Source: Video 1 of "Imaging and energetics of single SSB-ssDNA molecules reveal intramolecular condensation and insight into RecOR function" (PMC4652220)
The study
The authors image single molecules of single-stranded DNA (ssDNA) coated with the E. coli ssDNA-binding protein SSB, and also pull on such molecules with magnetic tweezers, to ask how salt and the SSB-interacting proteins RecO and RecR affect the protein-DNA complex. It is a purified system, with no cells.

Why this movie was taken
It follows one molecule while the buffer is changed from 0 to 100 mM sodium acetate. The DNA is denatured, biotinylated bacteriophage lambda DNA, attached to a streptavidin-coated glass surface in a microfluidic chamber and extended by buffer flow. SSB carries the dye Alexa Fluor 488, so the signal shows the protein on the DNA; flow rate and labelled SSB concentration are kept constant. Imaging is by TIRF microscopy, rendered as a topographical intensity map: colour and apparent relief represent fluorescence intensity (apparently purple low, red high; no colour scale is given). Single panel. The clock runs from 0.0 to 59.8 s; zero is when the pump was turned on, and the new buffer needs about 25 s to reach the chamber. Scale bar 2 µm.

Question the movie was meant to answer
Does raising the salt concentration affect the length or fluorescence of a single SSB-coated ssDNA molecule, and if so, how and when?

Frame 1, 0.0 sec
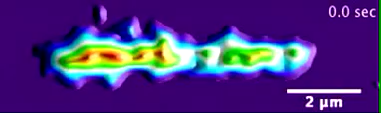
SSB, a homotetramer, coats ssDNA by wrapping it around its surface, and this movie asks how salt changes that wrapping on one molecule. In E. coli, SSB protects exposed ssDNA and removes secondary structure while staying dynamic enough for repair proteins to gain access. Earlier biochemistry shows that low salt favours a mode occluding about 35 nucleotides per tetramer, with roughly two subunits engaged. Higher salt favours about 65 nucleotides, with all four engaged. That shift should shorten the DNA and leave room for fewer tetramers, so length and Alexa Fluor 488 signal could both fall.

At time zero the complex is still in salt-free buffer, because the new buffer needs about 25 s to arrive. Flow holds the complex extended over roughly 7 µm, well short of the tens of micrometres expected for fully stretched bare lambda ssDNA, consistent with wrapping and modest tension. SSB signal runs along the whole molecule, so there are no obvious long bare stretches, but one half is clearly brighter. That half may be more slack and so pack more SSB per micrometre, or lie closer to the surface, where TIRF excitation is stronger. A single frame cannot separate these, or identify the tethered end. This is the baseline for the salt change.

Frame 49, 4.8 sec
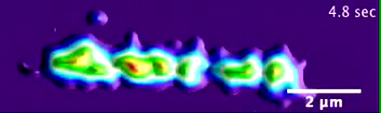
The SSB-ssDNA complex is still in its salt-free state, and what it shows here is thermal motion under flow, with a brief hold at its downstream end. Its length stays near 7 to 7.8 µm with no lasting trend, and salt is not due for about another 20 s. The end that was brighter at time zero holds its place, while the opposite end swings sideways by half a micrometre or more. This suggests that the steady end is the tether and the other is free and under the least tension.

The bright-half pattern did not last. From 3.7 to about 4.2 s the free end carries one compact, strong SSB signal about 6 µm from the tether and keeps to one spot, slightly to the side of the tether's line. By 4.5 s this patch is gone and the downstream third almost disappears. The loose end probably came down on the glass, where TIRF excitation is strongest, stuck for about half a second and let go. Elsewhere the peaks change from moment to moment, as expected from chain motion through the TIRF field plus photon noise. The dim, beaded look at 4.8 s is therefore not evidence of SSB loss or bare DNA.

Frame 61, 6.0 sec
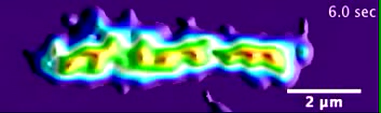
The SSB-ssDNA complex is still in salt-free buffer and fluctuates around an unchanged state, holding a length of about 7 µm. The downstream half, toward the presumed free end, loses much of its SSB signal at 5.0 to 5.2 s, is among the brightest parts by 5.4 s, weakens again at 5.6 s, and is bright at 5.8 and 6.0 s.

This quick return strengthens the view that dimming is not SSB loss. From other work, SSB leaves ssDNA slowly when nothing competes for it, and recoating a stretch of several micrometres within about 0.2 s is unlikely. Bleached dye would not recover. The loosely held half probably lifts away from the surface and sinks back, since TIRF excites only the lowest one or two hundred nanometres, with photon noise adding to the flicker. The more continuous signal at 6.0 s therefore need not mean more bound SSB. A real salt response would have to outlast these sub-second swings.

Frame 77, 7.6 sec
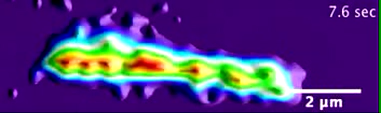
The SSB-ssDNA complex is still in salt-free buffer, and its free end is being moved by thermal motion and flow. From 6.5 to 6.8 s the SSB signal near that end gathers into one compact bright patch while the stretch just upstream dims. By 7.1 s the patch is gone, and by 7.6 s signal again runs along the whole molecule. In a chain tethered at one end, tension falls toward the free end, so slack there could bunch briefly and be drawn out again. However, the total length stays near 7 µm, so the end may instead have dipped toward the surface, into stronger TIRF excitation. Net SSB binding followed by loss is unlikely this fast.

By 7.6 s the downstream half has swung sideways, carrying the free end about 0.7 µm off its earlier line, while the other end barely moves. This pivoting strengthens the tether assignment. Neither change indicates a switch in SSB wrapping.

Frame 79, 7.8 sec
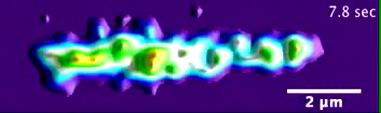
The SSB-ssDNA complex is still in salt-free buffer, and its free end swings back about 0.8 µm within 0.2 s, undoing the sideways excursion seen at 7.6 s. The tethered end barely moves. Flow probably realigned the loosely held half, and visible length goes from roughly 7 to 7.5 µm, within its earlier range.

SSB signal also drops along nearly the whole molecule between 7.6 and 7.7 s, and at 7.7 s a dark gap cuts off the last 1.5 to 2 µm. The strand is not broken there, because flow would carry a severed piece away. Instead the end stays in line and signal bridges the gap by 7.8 s. Since the tethered half dims too, lifting of the free half alone cannot explain this; the whole chain may have moved up in the TIRF field, or illumination or focus fluctuated. Mass SSB release within 0.1 s is unlikely, though whether the overall dimming recovers remains to be seen.

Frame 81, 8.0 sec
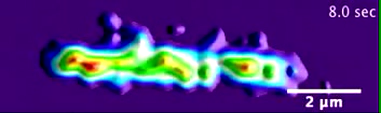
The SSB-ssDNA complex is still in salt-free buffer, and it settles the question left at 7.8 s: the dimming across the whole molecule was temporary. SSB signal rises again in the tethered half by 7.9 s and in the downstream half by 8.0 s, with strong peaks in both. Mass SSB release is therefore very unlikely, because tetramers would have had to recoat micrometres of ssDNA within about 0.3 s. Shifts in chain height within the TIRF field, or brief changes in illumination or focus, remain the likelier causes.

The free end meanwhile swings sideways by about 0.6 µm and draws back by about 0.4 µm, leaving a visible length just over 7 µm, within the earlier range. Its outermost tip is now faint, so some of this apparent shortening may be the tip fading from detection rather than the chain recoiling. With salt still about 17 s away, neither change is evidence of tighter wrapping.

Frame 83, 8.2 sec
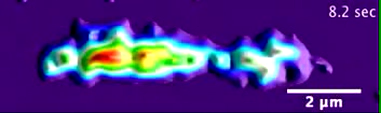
The SSB-ssDNA complex is still in salt-free buffer, and its free half again brightens and fades while the molecule as a whole stays the same. At 8.1 s the SSB signal concentrates in a patch about 1 µm long near the free end, and by 8.2 s that half is dim, broad and almost forked. The visible length stays at roughly 7 to 7.5 µm, so the patch did not come from the whole chain recoiling.

Unlike the dip at 7.7 s, much of the tethered half stays bright as the free half fades, so a drop in illumination or focus across the field is unlikely here. The loosely held half probably dipped toward the surface and then lifted or swung, with motion during the exposure perhaps blurring it into the forked shape. However, the outermost tethered end also dims at 8.2 s, where the chain should move least, so photon noise or local fluctuation contributes too. Neither change points to altered SSB wrapping.

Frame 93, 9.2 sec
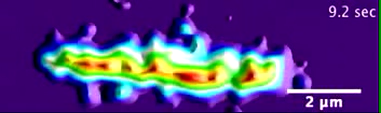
The SSB-ssDNA complex is still in salt-free buffer, about 16 s before the new buffer is due, and keeps its SSB coat while its shape fluctuates. SSB signal returns to both the free half and the outermost tethered end by 8.4 s. The fading at 8.2 s was therefore temporary, and the forked shape was not lasting branching or damage.

Signal then dips along much of the molecule at 8.5 s, rises by 8.7 s and partly dips again by 8.9 s, too quickly for cycles of SSB release and rebinding. The downstream half swings sideways by about 0.6 µm between 8.7 and 9.0 s, bending the chain partway along, and swings back by 9.2 s while the tethered end stays put.

Visible length is about 6.5 to 7 µm, slightly below the recent 7 to 7.5 µm. The free end may be a little more coiled, or its faint tip undetected. A salt effect would need a larger, lasting shortening.

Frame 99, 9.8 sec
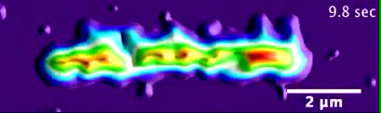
The SSB-ssDNA complex is still in salt-free buffer, and it shows again that dark gaps along it are transient. A gap opens about 4 µm from the tethered end at 9.3 s and is bridged by 9.5 s. Another appears about 5 µm along at 9.7 s, near where the 7.7 s gap lay, and fills by 9.8 s. The downstream piece stays in line each time, so the strand is intact.

SSB sliding is unlikely to explain these gaps. In other work tetramers diffuse at about 270 nucleotides squared per second on short ssDNA and about 170,000 on long, slack ssDNA (PMC12214019). Even the faster figure carries a tetramer only a few hundred nucleotides in 0.2 s, while half a micrometre of this extended lambda strand holds roughly 3,000. Local segments more likely lift in the TIRF field or are briefly pulled thin, with photon noise deepening the dips.

Visible length is back to just over 7 µm, with strong SSB signal near the free end, so the slight shortening at 9.2 s was not a lasting compaction.

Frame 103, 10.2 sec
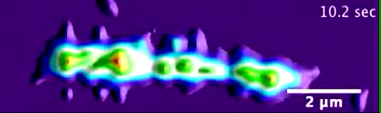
The SSB-ssDNA complex is still in salt-free buffer, and its loosely held half swings sideways again. Between 10.0 and 10.1 s the free end moves about 0.5 µm off line and stays there at 10.2 s, while the tethered end holds its place.

As the free half swings, its SSB signal breaks into two short patches at 10.1 s, with gaps about 4.5 and 6 µm from the tether. Signal rejoins the patches by 10.2 s, leaving only a weak neck near 5 µm, so the strand stayed connected. The tethered half remains strong at 10.1 s, which argues against a drop in illumination or focus across the field. The swinging half probably also tilted up in the TIRF field, or blurred during the exposure.

SSB signal is lower along most of the molecule at 10.2 s than at 9.8 s, but earlier dips this size reversed. Visible length remains near 7 to 7.5 µm, giving no sign of altered wrapping.

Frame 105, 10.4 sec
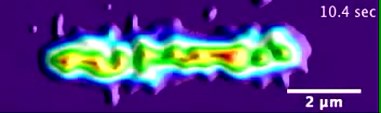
The SSB-ssDNA complex is still in salt-free buffer and recovers from the dip at 10.2 s, so that dimming was not SSB loss. By 10.4 s SSB signal is strong along most of the molecule. The weak neck about 5 µm from the tether has filled by 10.3 s and lies near the strongest peak by 10.4 s. A new narrow neck about 3.5 µm along at 10.3 s also fills within 0.1 s. Weak spots that move and refill this fast fit chain motion through the TIRF field plus photon noise, rather than fixed bare stretches of ssDNA.

The free end swings back about 0.7 µm across the flow, mostly after 10.3 s, ending on the other side of the tether's line. The outermost tethered end briefly fades at 10.3 s, leaving an isolated spot near its former edge, then returns, so the anchor probably did not slip. Visible length stays near 7 µm, with no sign of altered wrapping.

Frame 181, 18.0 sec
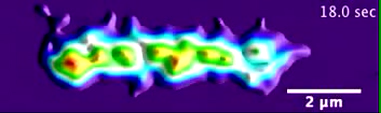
The SSB-ssDNA complex is still in salt-free buffer about 7 s before salt is due, and over nearly 8 s it shows no sustained compaction. Visible length mostly stays between about 6.5 and 7.5 µm, and the tethered end holds its place. At 11.7 s the SSB signal almost vanishes about 3 µm from the tether, but the stretch is bridged by 12.9 s and strong by 14.2 s. The downstream piece stays in line, so the strand remained intact.

The last 2 µm toward the free end flickers without a trend. It is weak at 15.5 s, split and ragged but not dim at 16.7 s, well filled at 17.1 s, and weak beyond a gap at 17.4 s. Its level averaged over each second stays about the same from 11 to 18 s, so this is not progressive SSB loss or bleaching. The slack end probably rises and sinks in the TIRF field and blurs as it swings, with photon noise adding to the dips. The coat therefore looks stable before salt arrives.

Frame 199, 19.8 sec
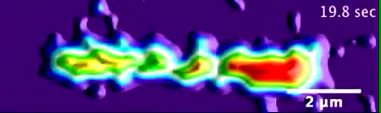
The SSB-ssDNA complex is probably still in salt-free buffer, about 5 s before salt is due, and its free end appears to stick to the surface. Between 18.2 and 18.4 s the downstream end abruptly gains a strong, compact SSB signal about 6.3 µm from the tether, and visible length steps from about 6.6 to 7.6 µm. The patch then persists to 19.8 s, and the end's sideways swings largely stop.

The patch lies at the same spot, slightly to the side of the tether's line, where the free end was briefly held near 4 s. Return to one place fits a sticky site on the glass. The end held there sits in the strongest TIRF excitation, and its faint outer tip becomes visible, so the apparent lengthening need not mean looser wrapping. Some coiling at the held end could add signal. The weak end at 18.0 s was therefore not SSB loss.

A gap about 4 µm from the tether at 19.5 s is largely bridged by 19.8 s, so the strand remains intact. While the end is held, visible length is a poor measure of how tightly the chain is wrapped.

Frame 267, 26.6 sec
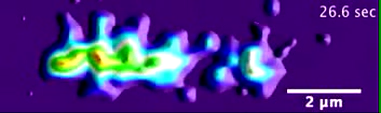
The SSB-ssDNA complex starts to shorten as salt becomes due, but its free end is held on the surface and hides the beginning. The end keeps its strong, laterally steady SSB signal until 22.4 s. From 22.5 to 23.0 s that signal weakens and the tip moves back toward the tether's line. Visible length is then still about 7 µm, so the loosened chain had not yet contracted. By 23.1 s the end is strong at the side again, about 0.3 µm nearer the tether, and visible length stays near 7 to 7.2 µm.

At 25.4 s the end comes free. The tip jumps about 1 µm toward the tether within 0.1 s, visible length falls from about 7.0 to 6.1 µm, and by 25.5 s the tip has swung to the other side. The chain then swings freely at 5.8 to 6.5 µm, below most of its salt-free range. Wrapping or folding therefore probably began between 23 and 25.4 s, built tension against the held end and may have helped pull it off. The jump itself is release, not the speed of rewrapping.

The dim free end and the gap about 4 µm from the tether at 26.6 s resemble earlier flicker and do not show SSB loss or breakage.

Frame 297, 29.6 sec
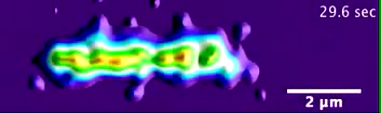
The SSB-ssDNA complex is now compacting, and the timing fits the arrival of salt. Visible length holds at about 6.2 to 6.4 µm until 28.1 s, then falls to about 5.7 µm by 29.1 s and 5.2 µm at 29.6 s, clearly below the salt-free range. The tethered end stays fixed while the free end draws back against constant flow. Signal remains strong up to the retreating end, so a faded tip no longer explains the shortening.

Wrapping more ssDNA around each tetramer, as in the 35- to 65-nucleotide shift, would do this. Salt screening of charge repulsion along the chain could also contribute. The pace may reflect salt concentration rising gradually as buffers mix.

SSB signal fills the 26.6 s gap by 27.1 s, so that dimming was not lasting protein loss. Strong peaks at 27.6 to 28.6 s fit similar protein packed into less length. Peaks are weaker at 29.6 s, but still within the flicker, so SSB release is not yet shown.

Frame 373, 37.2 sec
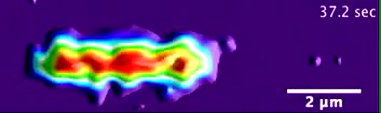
The SSB-ssDNA complex goes on contracting, more slowly than before. Visible length falls steadily from about 5.4 µm near 30 s to 5.0 µm at 32 s and 4.75 µm by 34 s, against unchanged flow. About 60% of the whole change from the salt-free length had come by 30 s and nearly 90% by 34 s. The chain then stretches out again to about 5.2 µm around 36 s before returning to about 4.8 µm by 37.2 s. The shortened state can therefore still give way a little to drag or thermal motion, but the free end never returns to its salt-free position, so the response is lasting.

From about 33 s, SSB signal is high along most of the molecule in most moments, outlasting the sub-second flicker. Similar protein packed into less length would do this, and a chain lying closer to the surface could add signal. This weakens the idea that a shift to the 65-nucleotide mode has already expelled many tetramers, although brighter TIRF excitation could hide some loss. Compaction may therefore involve folding of the coated chain on itself, probably through contacts between tetramers, besides tighter wrapping; the movie cannot separate them.

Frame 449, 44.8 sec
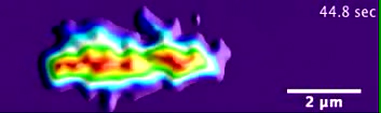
The SSB-ssDNA complex stays compacted in the new buffer, and most of the salt-driven shortening is over. Visible length eases from about 4.7 µm at 37.2 s to 4.2 to 4.5 µm between 38.5 and 43.5 s, then returns to about 4.8 µm at 44.8 s, so any further contraction is within the fluctuation. Under unchanged flow, this suggests that wrapping or folding now roughly balances the pull of drag.

The free end remains flexible. At 42.3 s it swings aside and broadens, with a hook-like SSB signal that could be a loose fold or motion blur; by 44.8 s it is back in line and narrower, so this was not a lasting fold.

SSB signal stays high along most of the molecule through 43.5 s, so a large loss of tetramers after compaction still looks unlikely. The lower peaks at 44.8 s, with a weak neck about 2.5 µm from the tether, are one moment only and could be flicker, bleaching or the start of SSB release.

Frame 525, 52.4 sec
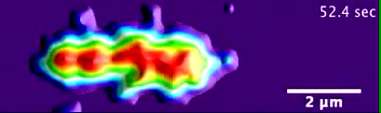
The SSB-ssDNA complex has settled into a compact steady state. Visible length fluctuates between about 4.2 and 4.9 µm with no trend, roughly 35 to 40% below its salt-free value, while the tethered end holds its place. With flow constant, the salt-driven folding or tighter wrapping has probably come into balance with drag.

The weaker SSB signal at 44.8 s was not the start of release. It is strong along most of the molecule by 46.1 to 47.3 s, dips near the middle at 49.9 s and near the free end at 51.1 s, then returns in both by 52.4 s. Any slow net loss of tetramers must be too small to see here, although the top of the intensity map may hide modest changes.

The downstream half is broad at 47.3 and 52.4 s but narrower between, so its loose segments probably still move or fold briefly. Compaction has not made the chain rigid.

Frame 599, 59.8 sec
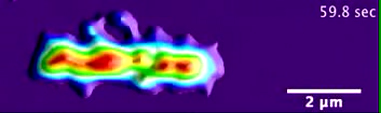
The SSB-ssDNA complex holds its compact steady state to the end of the movie. Visible length stays between about 4.2 and 5.0 µm with no trend, the tethered end keeps its place, and unchanged flow does not pull the chain back out. SSB signal is strong along the molecule at 53.6 s, lower at 56.1 s, strong again by 57.3 to 58.6 s, and lower at 59.8 s with a weak neck near the middle. Because the earlier dips reversed, this last one is not evidence of SSB release.

For this molecule, raising salt was therefore followed by shortening of about 35%, from a median near 7.0 µm to 4.5 or 4.6 µm. It began near the expected arrival at 25 s and was essentially complete by 38 s. Signal per length rose, which fits retained SSB packed more densely, though modest loss or a change in height could be hidden. Tighter wrapping probably contributes. The lack of obvious protein loss leaves room for folding through salt screening or contacts between tetramers. This movie cannot identify the mechanism or test reversibility, but in companion recordings without free SSB the chains also shortened in salt and lengthened again when it was removed.

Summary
SSB tetramers wrap ssDNA, so the length of the complex under constant flow reflects a balance between wrapping or folding and drag. Before salt was due (0 to about 25 s), SSB coated the freely moving molecule over a visible length of about 6.5 to 7.6 µm, median 7.0 µm. One end stayed fixed, presumably the tether, while the other swung over about 0.8 µm. Dim stretches and gaps in the SSB signal usually refilled within a fraction of a second, too fast for SSB loss and rebinding. They more likely reflect chain motion through the TIRF field, noise and fluctuations shared by the whole image, because both halves partly brightened and dimmed together.

The free end was held twice at the same spot about 6 µm from the tether, briefly near 4 s and again from 18.4 to 25.3 s with a short loosening at 22.5 to 23.0 s. Its signal was then strong and steady, and the molecule looked up to 0.8 µm longer. This was probably sticking to the glass rather than a change in wrapping.

At 25.4 s the held end came free and sprang back about 1 µm in 0.1 s, leaving a freely swinging chain of about 6.1 µm. The chain went on shortening against the flow, to about 5.2 µm at 29.6 s and 4.75 µm at 34 s, stretched briefly to 5.2 µm near 36 s, and settled at about 4.2 to 5.0 µm from 38 s to the end. SSB signal became concentrated in the shorter chain, most steadily from about 33 s, without obvious lasting protein loss.

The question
Yes for length: raising salt was followed by a lasting shortening of about 35%, from 7.0 to 4.5 or 4.6 µm. The chain was still about 7 µm long when it loosened at 22.5 to 23.0 s and had clearly shortened once released at 25.4 s. Contraction therefore probably began between these times, near the expected buffer arrival, partly hidden by the held end. It was about 60% complete by 30 s and essentially finished by 38 s. Frames at 0.0, 8.0 and 10.2 s show the extended state, 25.3 and 25.4 s the release, 29.6 s the contraction and 59.8 s the compact state.

For fluorescence the answer is partial. Signal per length rose, and total signal showed no obvious loss, fitting retained SSB packed more densely. However, flicker, chain height and the uncalibrated intensity map, whose top level fills much more of the compact molecule, could hide modest gain or loss. Free labelled SSB in the buffer could also replace any that left. One molecule, without a constant-salt control or salt removal, cannot prove cause, reversibility or mechanism. Companion movies without free SSB support salt as the cause and show reversibility: chains shortened by about 40% in 100 mM and far more in 400 mM sodium acetate, and lengthened again when salt was removed.

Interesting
1. The chain shortened without obvious SSB loss. A simple shift to the 65-nucleotide mode should expel many tetramers, so contacts between tetramers or reduced charge repulsion may fold the coated chain. In other work the disordered linker drives compaction of SSB nucleoprotein, and chloride opposes SSB condensation (PMC12143593). Confidence: moderate for retention, low for mechanism. Test: calibrated total intensity with height-insensitive illumination, SSB mutants lacking the linker or C-terminal tip, and chloride in place of acetate.

2. The held free end may have worked as an accidental force probe: contraction built tension until the end let go at 25.4 s. The sudden jump is that release, while the free chain itself shortened gradually over roughly 12 s. Salt may have risen gradually, or the complex may rearrange slowly. Confidence: high for the sudden release and gradual later shortening, moderate that the end was stuck, low that contraction pulled it off. Test: add a tracer dye to the incoming buffer, block the surface better, and make rapid salt steps on molecules held at constant force in magnetic tweezers.

3. Compacted complexes may stay dynamic: visible length wandered by about half a micrometre over seconds, for example from about 4.3 µm at 50 s to 4.8 µm at 52 to 53 s, and the free end broadened and hooked at 42.3 s. Loose folds might open and close, leaving room for repair proteins. Confidence: low, because sideways motion, blur and noise look similar. Test: faster imaging with separately labelled DNA sites and SSB, including salt-removal steps.

